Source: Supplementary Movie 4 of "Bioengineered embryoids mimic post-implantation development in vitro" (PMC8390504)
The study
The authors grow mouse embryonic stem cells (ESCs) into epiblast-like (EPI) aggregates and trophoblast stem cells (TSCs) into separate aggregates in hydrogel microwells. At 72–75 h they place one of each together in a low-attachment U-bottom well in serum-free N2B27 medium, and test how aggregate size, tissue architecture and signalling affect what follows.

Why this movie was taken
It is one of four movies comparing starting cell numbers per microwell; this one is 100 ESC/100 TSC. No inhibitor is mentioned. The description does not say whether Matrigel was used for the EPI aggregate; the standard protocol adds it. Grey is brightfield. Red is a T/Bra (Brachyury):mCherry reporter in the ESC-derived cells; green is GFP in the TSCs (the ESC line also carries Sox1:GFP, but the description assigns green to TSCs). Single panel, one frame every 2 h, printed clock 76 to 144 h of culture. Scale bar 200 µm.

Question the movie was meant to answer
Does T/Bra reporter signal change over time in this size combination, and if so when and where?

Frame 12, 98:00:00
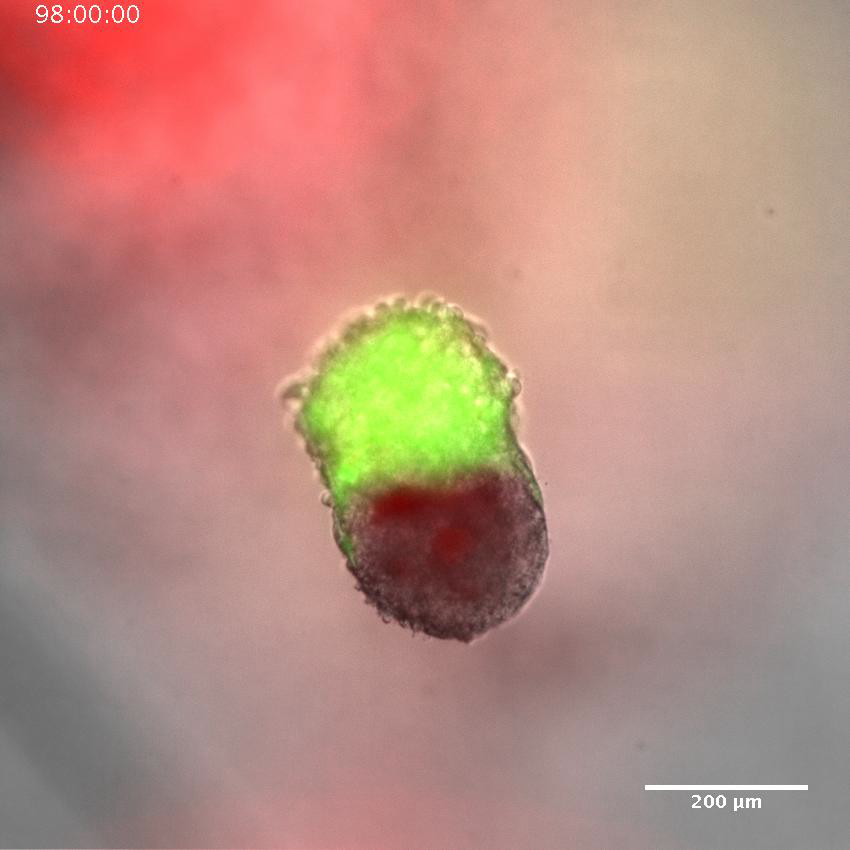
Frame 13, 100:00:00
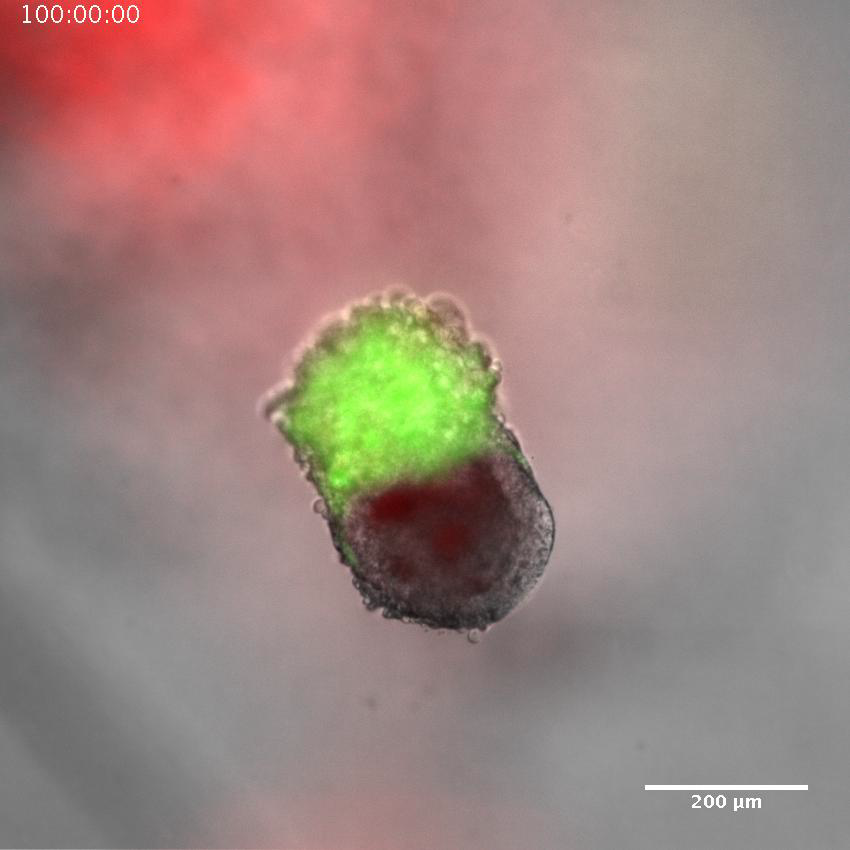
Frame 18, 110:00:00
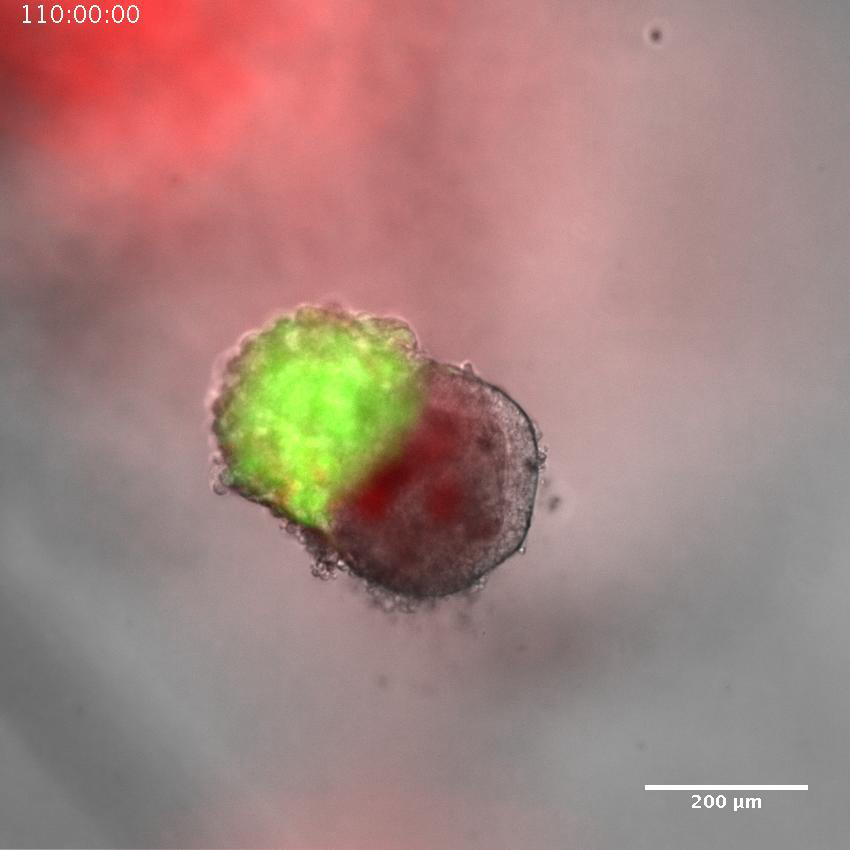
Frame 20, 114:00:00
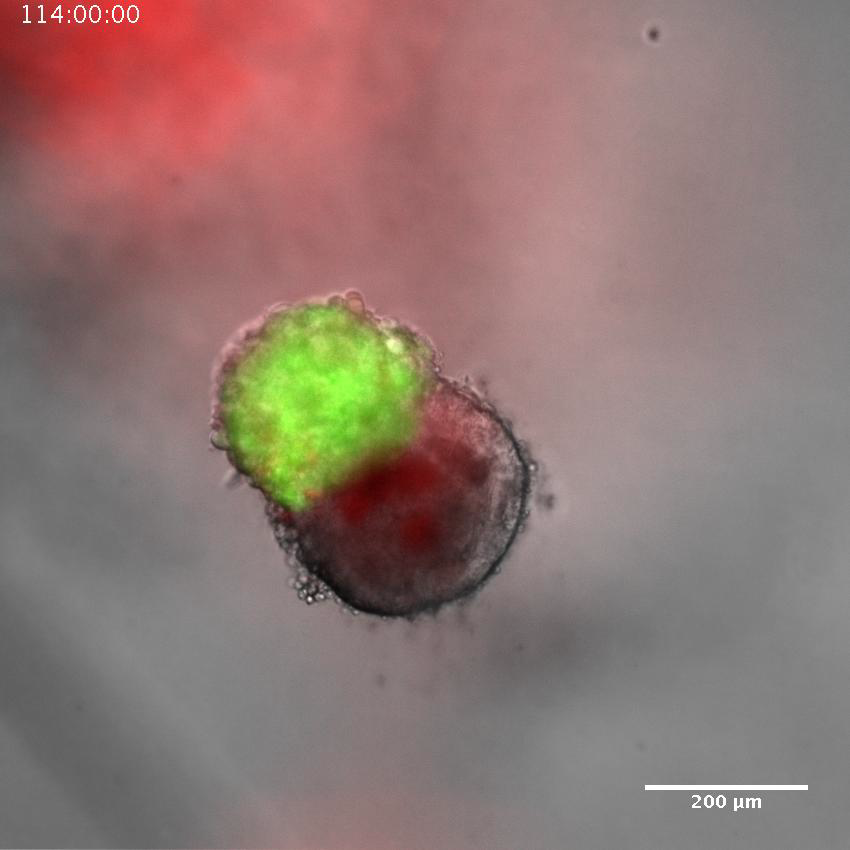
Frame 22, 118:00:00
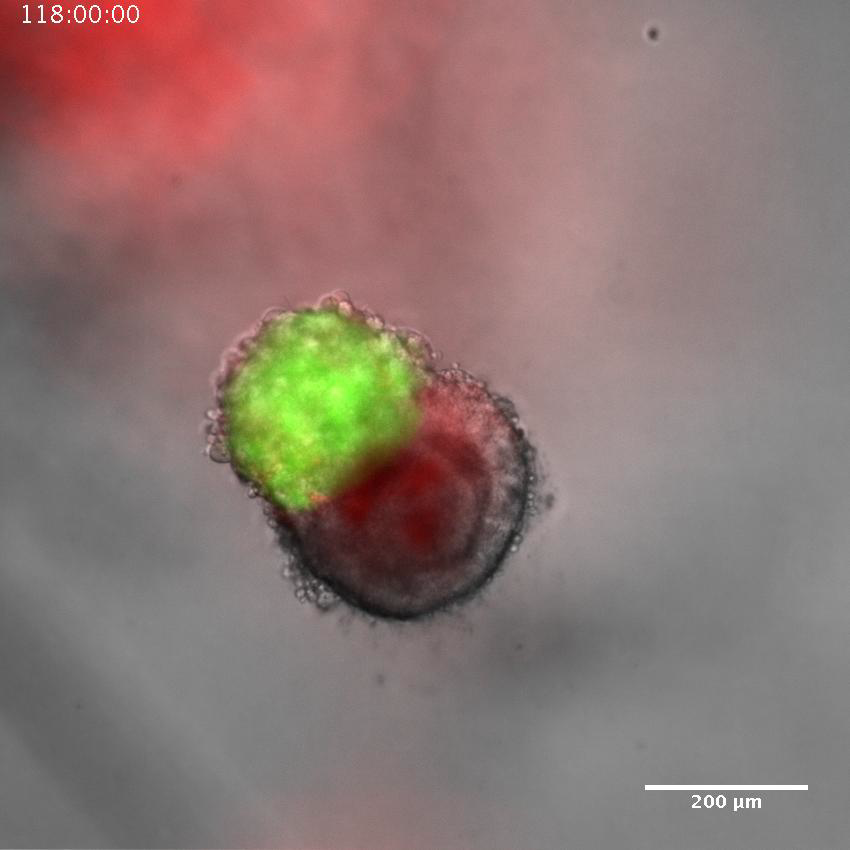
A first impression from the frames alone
The EPI tissue looks asymmetric before T/Bra turns on, and T/Bra rises at the end opposite the dark clumps, the TSC strip and the specks. Seen: at 98-106 h one end of the interface carries the strongest dark core clump, the longer GFP-positive TSC strip and, from about 104 h, T/Bra-channel specks in the TSC tissue; a cluster of rounded cells sits on the same flank by 108 h. The other flank has a smooth outline and a pale, clear rim by 100 h. The T/Bra shoulder appears at this cleaner end from about 106-110 h. Known: TSC-derived signals can promote Brachyury, and signal reception in epiblast depends on epithelial polarity and access to receptors. Inference: both ends touch TSCs, so TSC contact alone does not pick the end. An intact epithelial wall, or the lack of dying cells and TSC cover, may bias which end responds. One structure cannot separate this from coincidence: several features on two sides give only a few independent comparisons.

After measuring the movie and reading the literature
Early lopsidedness does not forecast the Brachyury side
In this mouse embryo model the end that later turns on Brachyury looked paler and less clumped beforehand, but in the one sister movie that could be compared it looked darker, so these looks matched the Brachyury end in 1 of 2 structures, no better than chance.

In this embryo model an epiblast-like aggregate fuses with a trophoblast aggregate and Brachyury later appears at one flank of the junction. The first reader saw that the flanks already differed, and that Brachyury rose at the cleaner one. The boldest claim I keep is a negative: this appearance matched the Brachyury end in 1 of 2 comparable structures.

The test that would settle it, blind scoring of many embryoids at 100 h with polarity, basement-membrane and cell-death stains, cannot be run on these files.

In the main movie two linked features are real. The silent end has the darker core, and the later Brachyury end is paler, in 5 of 5 frames at 98-106 h and nearly all measurement settings. Brachyury clears the local haze only at 108-112 h, not 106 h. Other parts fail. Which end has the longer trophoblast strip depends on the threshold (5 to 8 of 12 settings), and both ends have one. The outline near the later Brachyury end is not smoother. The early clear rim lies mostly round the distal cap. A tilt of red in the trophoblast is present from 104 h but may be bleed-through.

Movie 3, also from 100 ESCs but with fewer trophoblast cells, covers the same hours. The same script finds its Brachyury rise clearly, yet there the Brachyury end has the darker core in 5 of 5 frames and the darker flank by median in 5 of 5, though barely at 104 h. Trophoblast reach and red are not reversed; they favour neither side. Movie 6, without an epithelium, agrees with the first reader on specks and paleness, but its masks are poor. Movie 5 has trophoblast tips at both ends; Movie 7 has the core signal on the Brachyury side. Movie 2 cannot be compared.

The simplest explanation is coincidence: several linked features on two sides of one structure make about one comparison. Turning of the structure may add to the paleness. Neither an intact wall nor the lack of dying cells was measured directly, so cause is untested.

The source paper reports one-sided Brachyury, dependence on trophoblast contact and an epithelium that limits the response (Figs 1-4). I found no test of which side will respond; supplementary figures were unavailable. Mouse work explains why epiblast edges sense BMP, and gastruloids can form a single pole without trophoblast. A weak bias remains possible but is not supported.

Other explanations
1. Intact wall or lack of debris picks the responding end (first reader; about 8%). For: order of events in the main movie; Movie 6 partly. Against: Movie 3; outline texture in both movies (rougher at the later T/Bra end before onset, from 102 h in the main movie); the paper has the epithelium limiting T/Bra. No stain for polarity or death available.
2. TSC cover picks the end, either direction (about 4%). Reach has no stable side in either measured movie. Movie 7 by eye for more cover; Movie 5 has tips at both ends; Movie 6 opposite.
3. Tilt or depth makes one flank look pale (may explain part of paleness; compatible with coincidence). For: structure turned at 96-98 h and drifts to 104 h, rolled over at 118-120 h. Against: core difference stable across frames.
4. Paleness is an early part of the T/Bra-side change, not its cause (about 8%). For: gap widens at 104 h, 4 h before red. Against: Movie 3 does not pale before onset (0.50, 0.48, 0.52, 0.52, 0.50).
5. Red shoulder is haze: rejected; 30+ units over the adjacent ring at 116-118 h and still there at 120-122 h when haze drops (supplied sheets).

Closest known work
PMC8390504 (opened): nearest. Same structures, one-sided T/Bra next to TSCs, epithelium as a brake. Left as new: only the question whether a visible earlier asymmetry forecasts the side, for which the answer here is 1 of 2.
PMC6778081 (opened in passages): BMP receptors are basolateral and tight junctions confine response to the epiblast edge. Same: edge-restricted response. Differs: does not say which side.
PMC9033300 (opened in passages): gastruloids polarise T-Bra and E-cadherin before tip shape; 35/64 single pole. Differs: no TSCs.
PMC5702072 and PMC10212713 (abstracts only): T/Bra pole without extraembryonic tissue; human aggregates with streak-like cells distal to TSCs.

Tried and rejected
My earlier statement that Movie 3 reverses every feature was too wide: TSC reach changes side with the setting and TSC red is even. Edge-connected GFP reach loses thin strips. Automatic flank scoring of Movies 5, 6 and 7 is unreliable (Movie 5 crop cut the TSC, debris in masks), so these were read by eye on full crops. Movie 3 GFP reach of 211 µm at 98 h is green haze. End identity was not carried across the 96-98 h and 118-120 h breaks.

